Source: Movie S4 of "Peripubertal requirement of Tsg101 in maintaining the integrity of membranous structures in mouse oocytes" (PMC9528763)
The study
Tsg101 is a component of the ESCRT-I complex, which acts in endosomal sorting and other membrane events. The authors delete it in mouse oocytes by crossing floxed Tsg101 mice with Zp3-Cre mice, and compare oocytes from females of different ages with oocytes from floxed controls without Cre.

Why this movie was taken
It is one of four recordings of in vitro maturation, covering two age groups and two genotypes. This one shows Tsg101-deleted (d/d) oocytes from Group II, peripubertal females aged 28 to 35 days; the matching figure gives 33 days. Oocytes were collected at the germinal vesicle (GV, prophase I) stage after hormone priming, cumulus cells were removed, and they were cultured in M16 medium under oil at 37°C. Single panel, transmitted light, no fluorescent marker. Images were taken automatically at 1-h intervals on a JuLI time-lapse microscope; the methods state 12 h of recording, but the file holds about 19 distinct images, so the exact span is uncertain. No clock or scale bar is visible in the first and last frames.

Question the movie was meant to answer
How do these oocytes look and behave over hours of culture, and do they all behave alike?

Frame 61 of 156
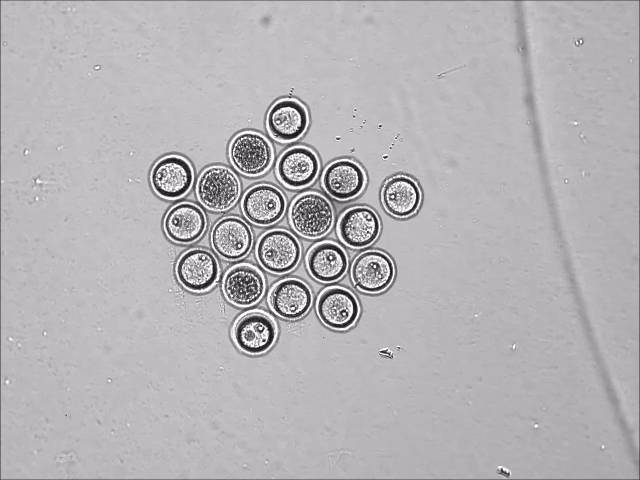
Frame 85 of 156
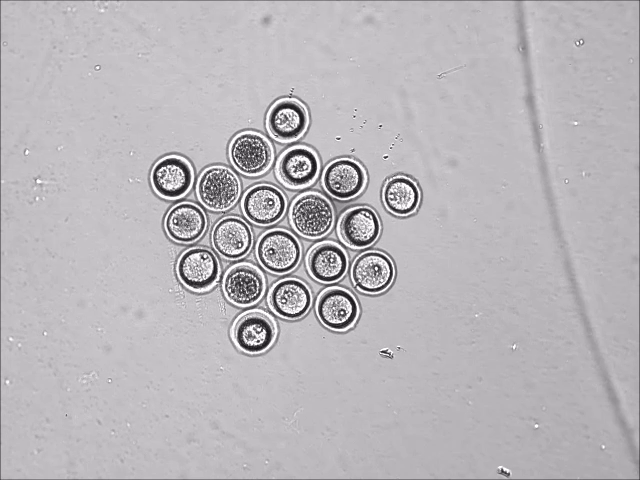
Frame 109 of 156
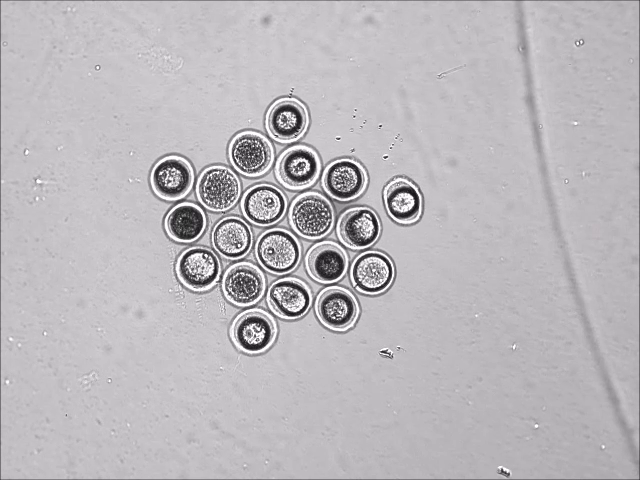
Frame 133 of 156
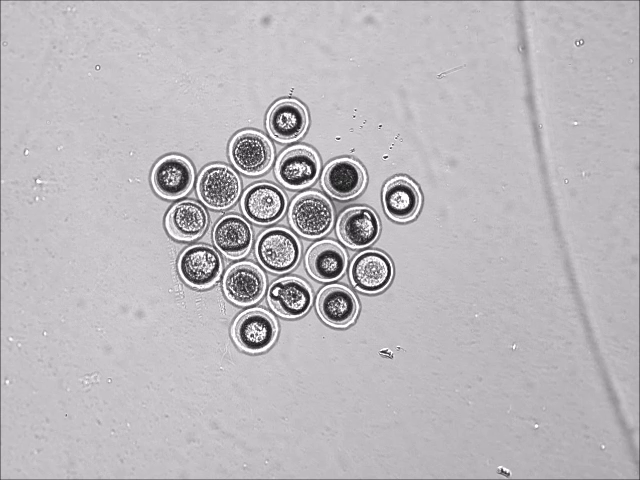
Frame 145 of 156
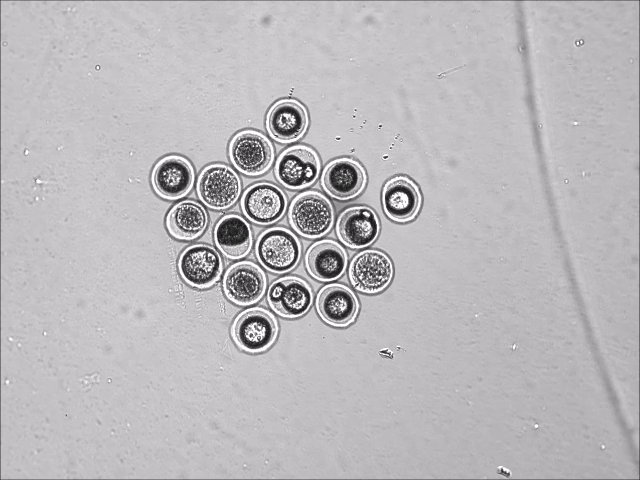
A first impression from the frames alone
Two oocytes push out a clear lobe where the nucleolus was last seen, without convincing meiotic progress. Frames: in the right-hand cell the nucleolus lies in a clear flattened lens against the cortex by frame 85. That cap bulges at frame 109 and is a small rounded lobe at 145. In the lower cell the nucleolus shifts to one side, a point forms there (99-109), and the point becomes a knob (124-133) and then a rounded lobe behind a narrow neck (145). Knowledge: a polar body normally follows GV breakdown and spindle assembly, and neither is seen here. Inference: a GV lodged under the cortex could weaken it locally, or the nucleus itself could be squeezed outward, a kind of self-enucleation. Bleb, fragmentation and abnormal polar body remain open.

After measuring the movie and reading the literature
Dying egg cells bulge where nucleus last sat
In one movie of mouse egg cells lacking Tsg101, 3 of 20 cells pushed out a rounded lobe on the side where the nucleus was last visible, in 2 of them sooner than a normal polar body would follow, but no marker shows whether the nucleus entered the lobe.

What is missing comes first. Whether the nucleus enters these lobes needs DNA, envelope and spindle markers and finer time steps; none exists for this movie. My test of whether the oocytes merely rolled gave correlations too weak to use.

A mouse oocyte normally breaks down its nucleus (germinal vesicle, GV), builds a spindle, and hours later pinches off a polar body. In this Tsg101-deleted dish, 3 of 20 oocytes form a lobe, 3 of 16 counting those not coarse by frame 48; the first reader named two. The movie has 11 distinct images. In the right-hand oocyte the nucleolus lies in a clear lens that flattens under the cortex (f84-96), bulges by f120 and is a bright lobe at f156. In the lower oocyte the nucleolus shifts about 95 degrees between f48 and f96, a bright spot reaches the teardrop tip at f108, and a necked lobe follows. The upper oocyte forms its lobe at f144-156. Lobes lie 14, 4-39 and 5 degrees from the last nucleolus view, but 18, 129 and 34 degrees from its first position.

Timing argues against ordinary polar bodies in 2 of the 3: they follow the last nucleolus sighting by about 1-3 steps, whereas age-matched controls mostly lose the nucleolus by f48-60 and extrude polar bodies at f144-156. The upper cell fits an abnormal polar body.

Much counts against a special nuclear event. Early lobes at 2/16 versus 0/20 controls are not statistically distinct (p = 0.19). One control carried a clear GV-side cap for hours, and a Group I mutant oocyte was a teardrop until f120 and then rounded up. Control polar bodies are equally clear and similar in size. A non-lobed neighbour shrank more than two lobed cells. Cells and reference frames were chosen after the fact.

The ordinary reading is strongest. The paper reports membrane blebs in 18/25 of these oocytes, and in 18/33 even with GV breakdown blocked, though drawn as small and multiple. Figure 1B's 12 h panel contains all three lobes; the text and table do not describe them. The nearest outside idea I opened is a bleb trapping a nuclear bud in tumour cells.

I rate a death-related bleb or fragment 0.55, nuclear expulsion 0.2, abnormal polar body 0.2, chance or rolling 0.05. What is left as new is a small, one-dish pattern of large lobes near the last nucleus position.

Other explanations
(a) Nuclear expulsion, about 0.2. For: 1 of 20 cells (10) shows the lens around the nucleolus becoming the lobe; in 1 more (17) the probable nucleolus reaches the tip before the neck. Against: no marker; control polar bodies look equally clear and are of similar size by eye; the nucleolus is never resolved inside a finished lobe.

(b) Abnormal or early polar body, about 0.2; plausible for cell 2 (5-7 steps), less so for 10 and 17 on timing. The paper counts polar bodies in 4/83 of this group. No spindle can be seen or excluded in transmitted light.

(c) Chance or rolling in the zona alone, about 0.05. S3 frame-1 nucleolus versus polar-body angle: 16-173 deg, median 101, n = 11, so starting position predicts nothing there, but those intervals are longer than the ones used for the mutant. Using frame 1 in the mutant gives 18, 129 and 34 deg, i.e. 1 of 3 misses widely. Three matches within 39 deg has chance about 1% ((39/180)^3), but cells and reference frames were picked after the fact. Rotation matching in cell 17 was too weak to decide (0.15-0.37).

(d) Clear cap or teardrop as normal shape change: 1 of 20 S3 controls (cell 0) carries a clear GV-side cap from f48 to f120 and then a polar body there. A Group I d/d oocyte in S2 near x295 y300 is a teardrop from f48 to f120 and round by f144. So cap and teardrop are not specific; the early necked lobe is the part not matched.

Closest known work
Nearest is the source paper, PMC9528763 (opened): same oocytes, shrinkage, rupture and membrane blebs, and the lobes are visible in its Figure 1B. Left as new: 3 of 20 oocytes with one large lobe near the last nucleolus position, 2 of them early.

PMC3206950 (opened at passages): a large cytoplasmic bleb traps a nuclear bud in interphase tumour cells; differs in cell type and in only part of the nucleus leaving. PMC7054987 (opened at passages): active centring of the mouse oocyte nucleus, with off-centre nuclei linked to poor outcome; no expulsion in the passages read. PMC7125192 (opened at passages): low cortical tension gives smaller oocytes and misaligned chromosomes; my word search returned no bleb passage. PMC3179692 (abstract only, not opened): chromosome-induced cortical cap and second polar body extrusion in mouse eggs. 1970s cytochalasin pseudocleavage of mouse oocytes is a memory lead that one search did not retrieve.

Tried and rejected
First crops were centred on the wrong oocytes and redone. Texture rotation to separate rolling from nuclear movement: low correlation in cell 17, and centres mislocated in cells 11, 12 and 14; unused. Filled-area measure failed in cells 8, 12 and 17, and in the usable cells did not separate lobed from non-lobed. Lobe brightness (means 152-186, maxima 255, background 194) rejected as a sign of nucleus: pixels saturate and small spheres act as lenses. Lobe size rejected: similar to control polar bodies. Teardrop and cap shape rejected as specific, since both occur in other movies. Drift or focus artefact rejected: neighbours stay in place and the lobes persist in the published 12 h panel.

